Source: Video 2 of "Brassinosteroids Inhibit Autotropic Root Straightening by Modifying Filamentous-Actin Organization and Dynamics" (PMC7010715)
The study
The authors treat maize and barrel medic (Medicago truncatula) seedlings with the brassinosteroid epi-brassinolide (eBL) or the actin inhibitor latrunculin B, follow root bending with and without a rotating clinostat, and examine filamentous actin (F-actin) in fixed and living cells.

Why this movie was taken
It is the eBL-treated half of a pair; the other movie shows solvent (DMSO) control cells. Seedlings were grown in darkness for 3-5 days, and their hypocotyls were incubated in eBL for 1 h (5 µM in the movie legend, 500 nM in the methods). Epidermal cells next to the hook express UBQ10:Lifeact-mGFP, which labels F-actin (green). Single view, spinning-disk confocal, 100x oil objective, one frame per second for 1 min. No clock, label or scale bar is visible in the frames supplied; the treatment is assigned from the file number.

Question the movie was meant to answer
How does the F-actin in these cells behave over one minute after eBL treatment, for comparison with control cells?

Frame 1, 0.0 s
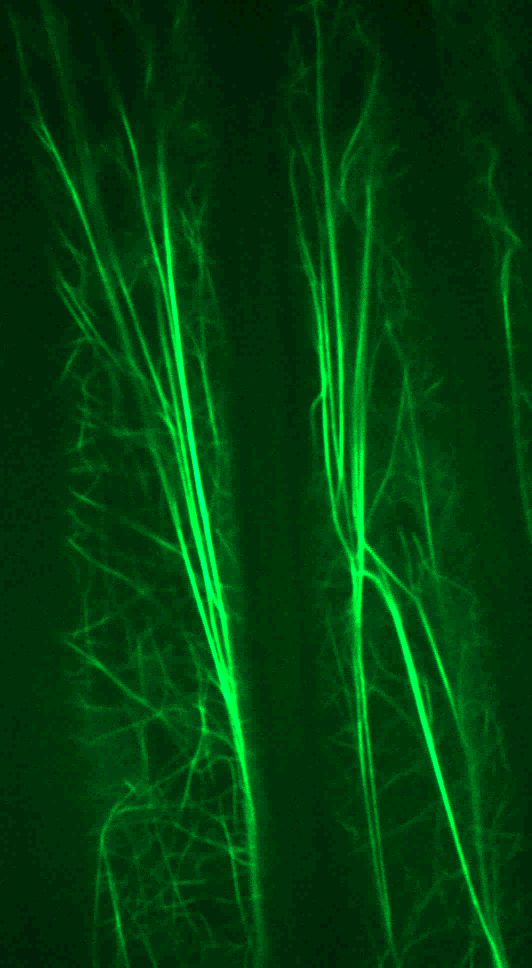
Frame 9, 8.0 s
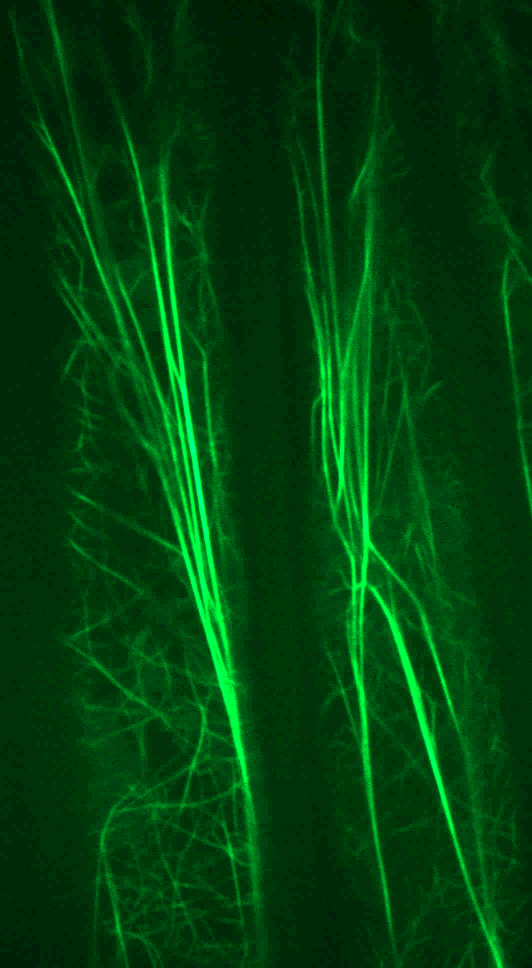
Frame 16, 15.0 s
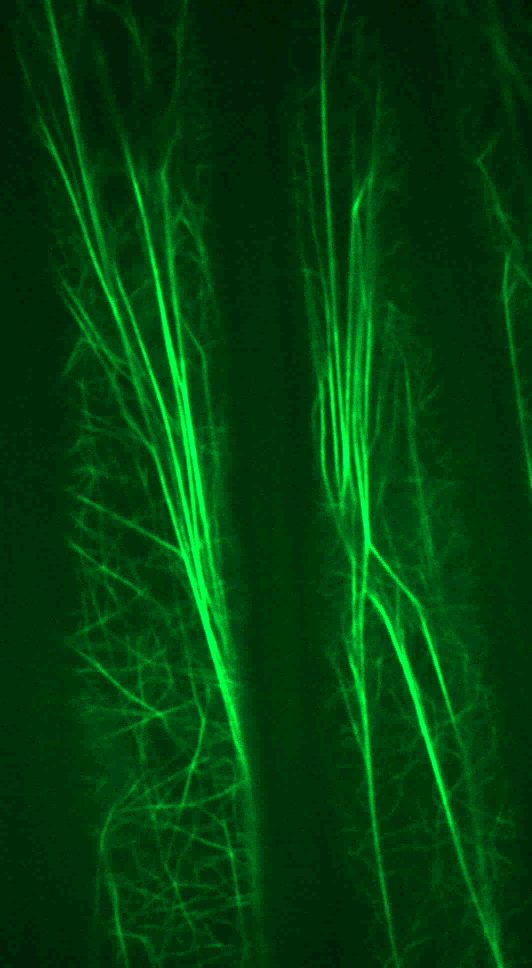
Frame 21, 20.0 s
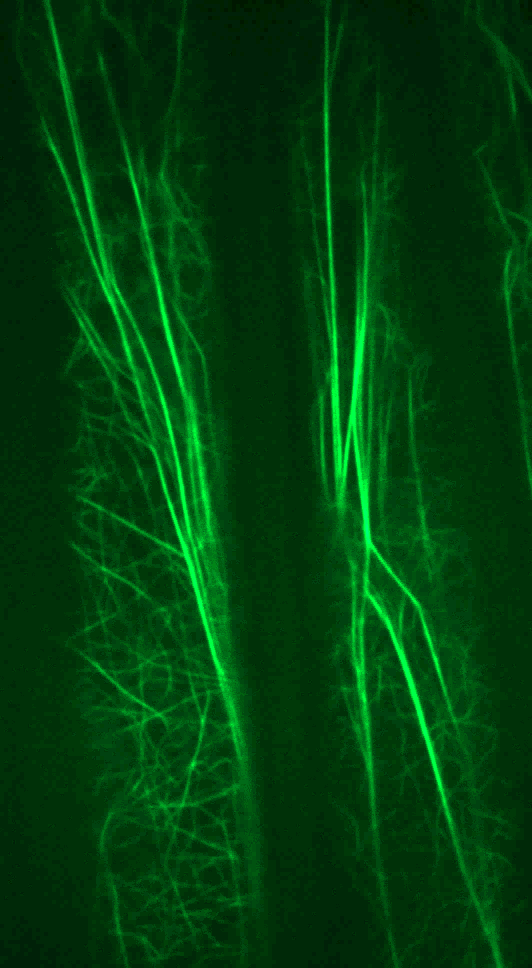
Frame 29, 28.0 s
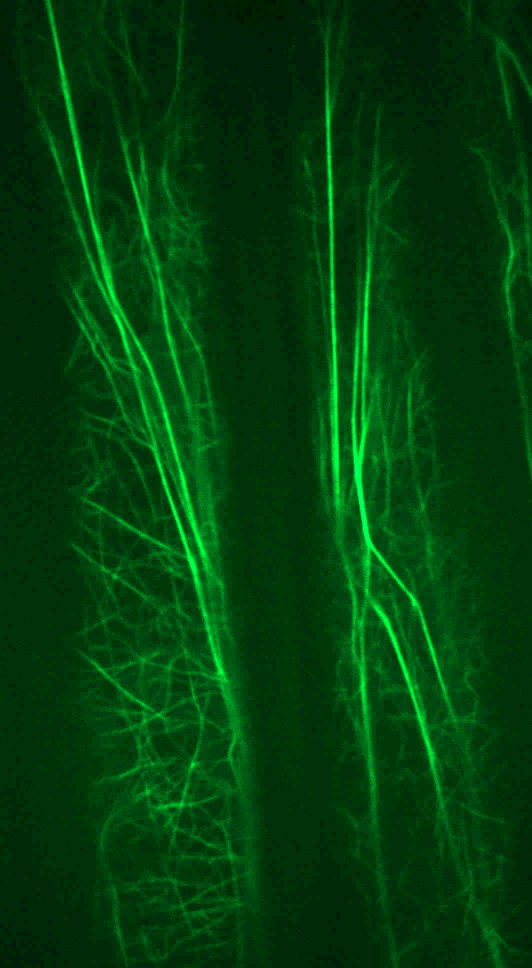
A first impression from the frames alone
A cable end seems to be held as a bright kinked tip, then let go, straighten and slide. Seen: a short, bright, spindle-like kinked tip sits at nearly the same level from about 3-5 s to 13-15 s. Between about 15 and 17 s the kink straightens, and the bright trailing end then moves toward the junction until about 27 s, while the neighbouring outer cable keeps its place. The notes describe the sliding but not the preceding stationary phase. Inference: the end may be tethered, with load building before release (catch and release), rather than gliding continuously. Myosin XI pulling is a plausible driver from established work but is unlabelled here. The tip at 13 s and the trailing end at 18 s may not be the same structure.

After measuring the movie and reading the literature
An actin cable's bent end creeps, then slides
In one plant cell, a bent actin cable end crept slowly for about ten seconds and, as the bend straightened, a cable end ran down the cell several times faster, but the movie cannot show that these are one strand or that it had been tied down and let go.

Plant cells rearrange thick actin cables within seconds by sliding, buckling and re-bundling. The first reader proposed that a cable end is held at a bright kink and then let go. The tests that would decide this, strand identity in z, an anchor marker, a motor marker and repeats, are not possible here. What follows is one event in one cell.

The core is visible. A bright oblique segment ends in an elbow in frames 8-17, disappears as the strand straightens at frames 17-19, and a bright trailing end runs towards the junction. Rear-end picks move at about 1 px/s in frames 7-11, 4 px/s in frames 11-17, 35 px/s in frames 17-20 and 13.6 px/s afterwards; one constant speed fits badly. The proposed refutation, steady motion from the start, was therefore not met, provided the picks follow one strand.

That proviso is weak. At frame 18 there are two candidate edges, and one near y 215-224 stays in place in most later frames, so it may belong to another strand; frame 20 has three candidates. The kink's lower connection changes from the right to the left limb while that limb sharpens out of a diffuse group. Strand exchange is a serious rival.

Two parts of the description fail. The tip is not one object from frame 4 to 14: two strands are there early, and one slides through and is gone by frame 8. Nor is it stationary: the segment creeps in every frame from 9 to 17. Meanwhile another end in the same bundle slides at 12.4 px/s, close to the later steady speed. I favour ordinary sliding in which a bent, slow end joins motion already under way; the force and any resistance are untested.

The burst would suit recoil, but taking up the slack of a bend would also give it. The upper cell also comes into better focus from frame 17 and a static cable nearly doubles in peak brightness. Focus should lengthen the cable upwards, whereas the end moves down, so focus alone does not explain it.

In the DMSO movie, two bundle kinks persist, so kinks are not special to eBL. Neither was followed by a fast slide; below one, the bundle end stays parked.

The source uses the movies only for global change measures, and Figure 6 does not show this event. The nearest paper opened already lists bundle buckling, myosin-dependent sliding and membrane anchoring; pause-and-go sliding is known in vitro. What is left is one slow-then-fast trace, with stored-load release possible but unproven.

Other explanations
1. Strand exchange or zippering, the tip and sliding end being different strands (about 30%). For: left-limb signal (x 343-361) rises 347 to 1033 in f9-18 and sharpens, while the whole group rises less, 1653 to 2131; the f4 tip is not the f13 tip; two edges at f18, one of them then static. Against: the oblique piece vanishes in the same second as the straight bright end appears.
2. Tethered end, load stored, sudden release (about 15%). For: about ninefold change, 4 to 35 px/s, then 13.6 px/s, at the moment of straightening. Against: the end creeps throughout; nothing marks an anchor or tension; the burst depends on ambiguous picks; straightening slack alone could give it; 0 of 2 control kinks released this way.
3. Focus or tilt change producing the apparent event (about 10%). For: the upper part of the cell sharpens and the static cable nearly doubles in peak from f17 to f21. Against: tissue coming into focus at the top should extend the visible end upward, yet it moved down by about 200 px beside a cable that stayed in place. Focus may still contribute to the brightening at f17-18.
4. Severing or depolymerisation: low; the bright end keeps its form while travelling (inference).
eBL effect: not testable with one movie per treatment.

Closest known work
PMC3426786 (opened), nearest: a review saying that plant actin bundles elongate, buckle, bundle and are severed, that myosin-dependent sliding helps reorganise the array (citing Smertenko 2010), that formins can anchor actin at the membrane, and that anchored filaments can be fragmented and released. Same: the separate parts. Left as new: only a timed slow-then-fast trace of one end, if it is one strand.
PMC13280191 (opened): states that myosin XI forces buckle filaments (citing Cai 2014); the model itself has single filaments and no myosin.
PMC5524339 (opened): filaments pause and then slide, about twofold faster, in vitro when a few strongly binding myosins are present; strain release considered and ruled out. Muscle and Dictyostelium myosin II on glass, not plant bundles.
PMC2504477 (opened): onion epidermal particle streaming near 2.5 um/s; similar speed range, different object.
PMC5441911 (not opened; abstract): NET3B links ER and actin, a candidate tether only.

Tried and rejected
A fixed-polyline kymograph lost the strand when it moved sideways at frame 18; band kymographs replaced it. Threshold tracking jumped between overlapping strands and was not used for speeds. Repeated frames and bleaching were rejected. A single stationary tip in frames 4-14 was rejected. Focus change was found but gives the wrong direction of end motion. In the DMSO movie, kink A is visible from about frame 13 to 39 and the bundle below it keeps an upper edge at y 255-281 through frame 61 in nearly all sampled frames: no fast slide. Kink B persists for about 20 frames by eye, but its tracked corner drifts or is noisy (x 421-446), so it is qualitative. Ten literature searches found no matching event; the core papers (Staiger 2009, Smertenko 2010, Cai 2014) were seen only as citations.

